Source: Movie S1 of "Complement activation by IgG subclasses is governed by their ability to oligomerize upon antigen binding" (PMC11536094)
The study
The authors compare the four IgG antibody subclasses, which differ mainly in the hinge linking the Fab arms to the Fc part, and ask how each behaves on antigen-bearing surfaces and how this relates to complement. There are no cells here: anti-DNP antibodies are added to a synthetic supported lipid bilayer containing DNP-labelled lipids (DNP is the antigen; gel-phase lipids).

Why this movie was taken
To look at higher resolution at unmutated IgG3 (IgG3-DNP) bound to the bilayer, following individual particles over time. It is high-speed atomic force microscopy in tapping mode, in liquid, at room temperature. There is no fluorescent marker: colour is height, from dark (0 nm) to bright (15 nm). Single panel, top view, 200 x 200 nm (100 x 100 pixels, enlarged in the file), 2 s per scan. No clock or scale bar is visible in the frames supplied; the file has 9 frames, only about 5 of them distinct, so file frames may not each be a new scan.

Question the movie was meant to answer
What are the size, shape and height of IgG3 particles on the membrane, and do these or their positions change over time?

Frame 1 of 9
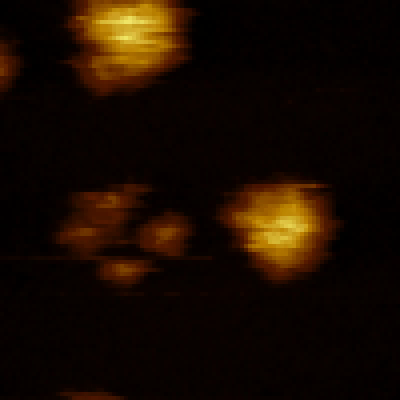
IgG3 antibodies are bound to a membrane carrying their antigen, DNP, and they already sit there in at least two size classes. Each IgG3 has two Fab arms that grip DNP-lipids and an Fc part joined to them by an unusually long hinge. Because gel-phase lipids hardly diffuse, a bound antibody should move mainly by releasing and rebinding its Fabs. In IgG1, other work shows that neighbouring Fcs can associate into oligomers up to hexamers, the platform that C1q binds to start complement. The movie asks whether IgG3 particles keep their size, height and place.

Two tall particles stand out, one cut by the field edge. The complete one is about 55-60 nm wide and, by the height scale, roughly 11-13 nm high. That is too broad for one IgG of 10-15 nm, even allowing for tip broadening, so it is probably an oligomer with Fcs raised above the Fabs. Beside it, several low particles, about 4-6 nm high and some under 30 nm across, are probably single IgG3s or small assemblies lying flatter. The ragged, line-to-line outlines may reflect flexible domains moving during the scan, or tip disturbance. The bare membrane between particles shows sparse binding. Mobility cannot be judged yet.

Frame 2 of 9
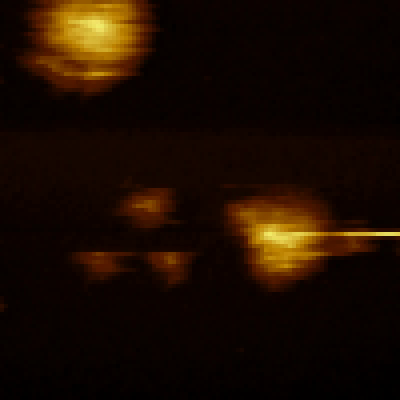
The large IgG3 assemblies appear to move differently, but this is weak evidence that either changed its grip on DNP. The assembly at the field edge is displaced by about 18 nm, whereas its tall partner moves only about 6 nm in another direction. Uniform drift between scans would carry both alike. A sudden shift of the sample or scan area partway through this scan would not, and a band of raised baseline crosses the bare membrane between the two assemblies, as if the scan was disturbed there. An intact oligomer held by many Fabs would have to release and rebind nearly all of them to step that far, so a mid-scan shift is the simpler reading. Both assemblies keep about the same width and height, so nothing suggests that antibodies leave or join them.

The low particles rearrange more: the group of about four is now three, in new places, still about 5-6 nm high. They may be held by fewer Fabs and so step or detach more easily, but the scans are too far apart to match individuals. Two of them begin abruptly on the same scan line, so their outlines are unreliable. A low lobe now lies beside the steadier large assembly, perhaps a neighbouring IgG3; the streak there is a tip disturbance.

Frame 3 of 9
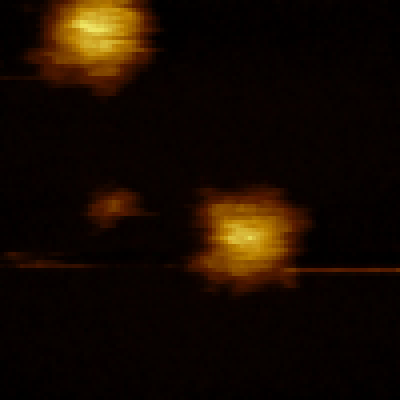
Both large IgG3 assemblies survive this interval, but the low antibodies around them become fewer. The previously steadier assembly is now displaced by about 18 nm, yet stays about 11-13 nm high and similar in width, so nothing suggests that it breaks up. The edge assembly barely moves, so the spacing between the two returns to its frame 1 value, with centres about 75 nm apart along the direction of the shift.

The remaining low particle shifts by nearly the same distance in the same direction as its large neighbour. Independent release and rebinding of Fabs would rarely match two separate particles, and would hardly restore the earlier spacing as well. A shift of the sample or scan area that began partway through the previous scan explains all three positions, so both assemblies probably stayed where they were bound.

Of three low particles, one remains clear. The other two are replaced by a few streaked lines, perhaps because weakly held IgG3s detached or were swept along by the tip. The large assembly's lower edge has new low lobes, and the lobe seen beside it is gone. A neighbour may have joined it, but flexible domains or tip disturbance could look the same.

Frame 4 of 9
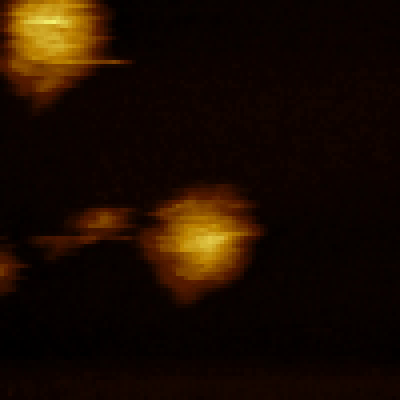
The two large IgG3 assemblies stay intact and keep their spacing while both shift about 22-24 nm in the same direction. That matched step is most simply a shift of the sample or scan area, since separate antibodies releasing and rebinding DNP would rarely move alike. Their height stays near 11-13 nm and their width is similar. Both now taper to similar low points, so this outline change is probably a shared tip or drift effect rather than Fc or Fab rearrangement.

The low IgG3 beside the large one does not follow: its main part is displaced by only about 10 nm, mostly across that direction, and so ends up about 17 nm closer to the assembly, nearly closing the gap. A streaked fragment beginning on one scan line lies on the far side, about as far along the shift as the particle would be had it simply moved with the assemblies, and the large assembly does not jump at that line. This low particle may therefore have moved during the scan, by changing Fab grip or being pushed by the tip; a second antibody is also possible.

A low particle at the field edge roughly matches the earlier streaks after the shift, weakening my suggestion that both missing IgG3s detached.

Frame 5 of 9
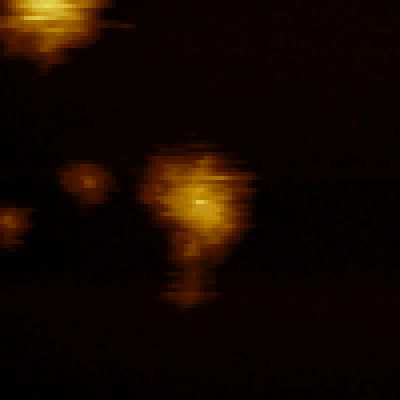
The large IgG3 assembly seems to send a thin extension about 20-25 nm across the membrane, but this is probably its existing low taper drawn out by a shift during the scan, not an antibody joining or leaving. All four particles are displaced by about 18-24 nm in nearly the same direction, except the tip of the extension, which lies where the tip of the taper lay in frame 4. From that tip, the width and height of the first few lines match the taper's end; the thin neck then shows nearly the same narrow profile, about 3 nm high, line after line. That is what a scan records when the field moves along with the line being drawn. A step in the membrane baseline near the outer part of the neck also points to a disturbance there. A bound IgG3 lying flat could be about this long, but these coincidences make it unlikely.

The assembly's core persists and is slightly lower, about 10-11 nm. The shared step again leaves the particles' places on the membrane largely unchanged, and the complete assembly now lies close to the centre of the field, so the scan area may have been deliberately recentred. The low neighbour is one compact particle, about 5-6 nm high, and its streaked fragment is gone. This makes a second antibody there less likely and favours one IgG3 that was briefly disturbed during the earlier scan.

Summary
Anti-DNP IgG3 binds DNP-lipids through its two Fab arms, and its long hinge leaves the Fc free to rise or lie down. On this gel-phase membrane the bound antibody forms two classes. Two large assemblies, the complete one 50-60 nm wide and about 10-13 nm high, are probably oligomers. Several low particles, about 5-6 nm high and some under 30 nm across, are probably single IgG3s: particles of that height and area are called monomers in the companion IgG3 movie, and the complete assembly resembles in height, area and volume the particle called a hexamer in another.

All nine frames differ, so they are nine scans spanning about 16 s if consecutive. Both assemblies persist throughout. Their spacing differs clearly in frame 2 and is restored in frames 3-6, so the edge assembly's apparent step was most likely a shift during scanning. The shared steps in frames 4 and 5 also move the field, not the antibodies, and leave the complete assembly near its centre.

The low particles change more. About four beside the complete assembly in frame 1 become three in frame 2 and one clear particle plus streaks in frame 3. Two compact ones then persist through frames 5-9. The thin extension in frame 5 is gone in frame 6 and was probably a scan distortion. In frames 7-9 a low lobe emerges at the edge assembly and is nearly separate in frame 9.

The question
The movie answers partly. IgG3 forms broad, roughly rounded particles with ragged outlines, much larger than one antibody, alongside small low ones. The large ones stay in place to within a few nanometres in frames 1 and 3-6; later the edge assembly is mostly outside the field. In the same DNP-membrane system, single IgG3 Fc-Fc bonds last about 14 s and Fab-DNP bonds about 5 s, with quick rebinding (PMC12257888), so a multiply bonded oligomer should outlast this movie. The complete assembly's apparent height falls from about 12 to 10 nm, but its low neighbour also falls, from about 6 to 5 nm, so a change in imaging conditions is more likely than lost antibody. On antigen-bearing liposomes, IgG3 Fc platforms stand about 22 nm above the membrane (PMC10328927). The lower height here may mean wider Fab spacing on immobile lipids, a folded hinge, or compression by the tip. Only two large particles, one cut off, and tip broadening leave antibody number and Fc arrangement unproven.

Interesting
1. Particles here are either tall or low, but the companion IgG3 movie includes a tetramer about 8-10 nm high, so the gap probably reflects few particles. In this membrane system oligomers are thought to grow by recruiting IgG from solution, because bivalently bound neighbours cannot bring their Fcs together (PMC12257888). Confidence is low for any pathway here, since no growth step is clearly seen. Measuring heights and volumes of many particles at different antibody doses, with Fc mutants that block or favour oligomers, would test it.

2. The low particle beside the large assembly moves about 17 nm towards it between frames 3 and 4, partly returns by frame 5, and then wanders by several nanometres. Fewer Fab contacts could make single IgG3s less stable. Confidence is moderate for the movement, low for the cause, since a scanning tip can disrupt even very strong bonds (PMC7496922). Vary tapping force and DNP density, correcting drift against the large assemblies.

3. The lobe at the edge assembly is about 20 nm across and 5-6 nm high in frame 9, like a low IgG3, and is joined to the assembly by a neck about 3 nm high. It appears while the complete assembly moves no more than a few nanometres, unlike the frame 5 extension. An IgG3 may be leaving, arriving, or swinging out while still attached. Confidence is moderate for the change, low for its meaning, because most of the assembly is out of view. Longer, gentler scans of whole assemblies would distinguish these, and adding C1q would test whether such assemblies bind it.

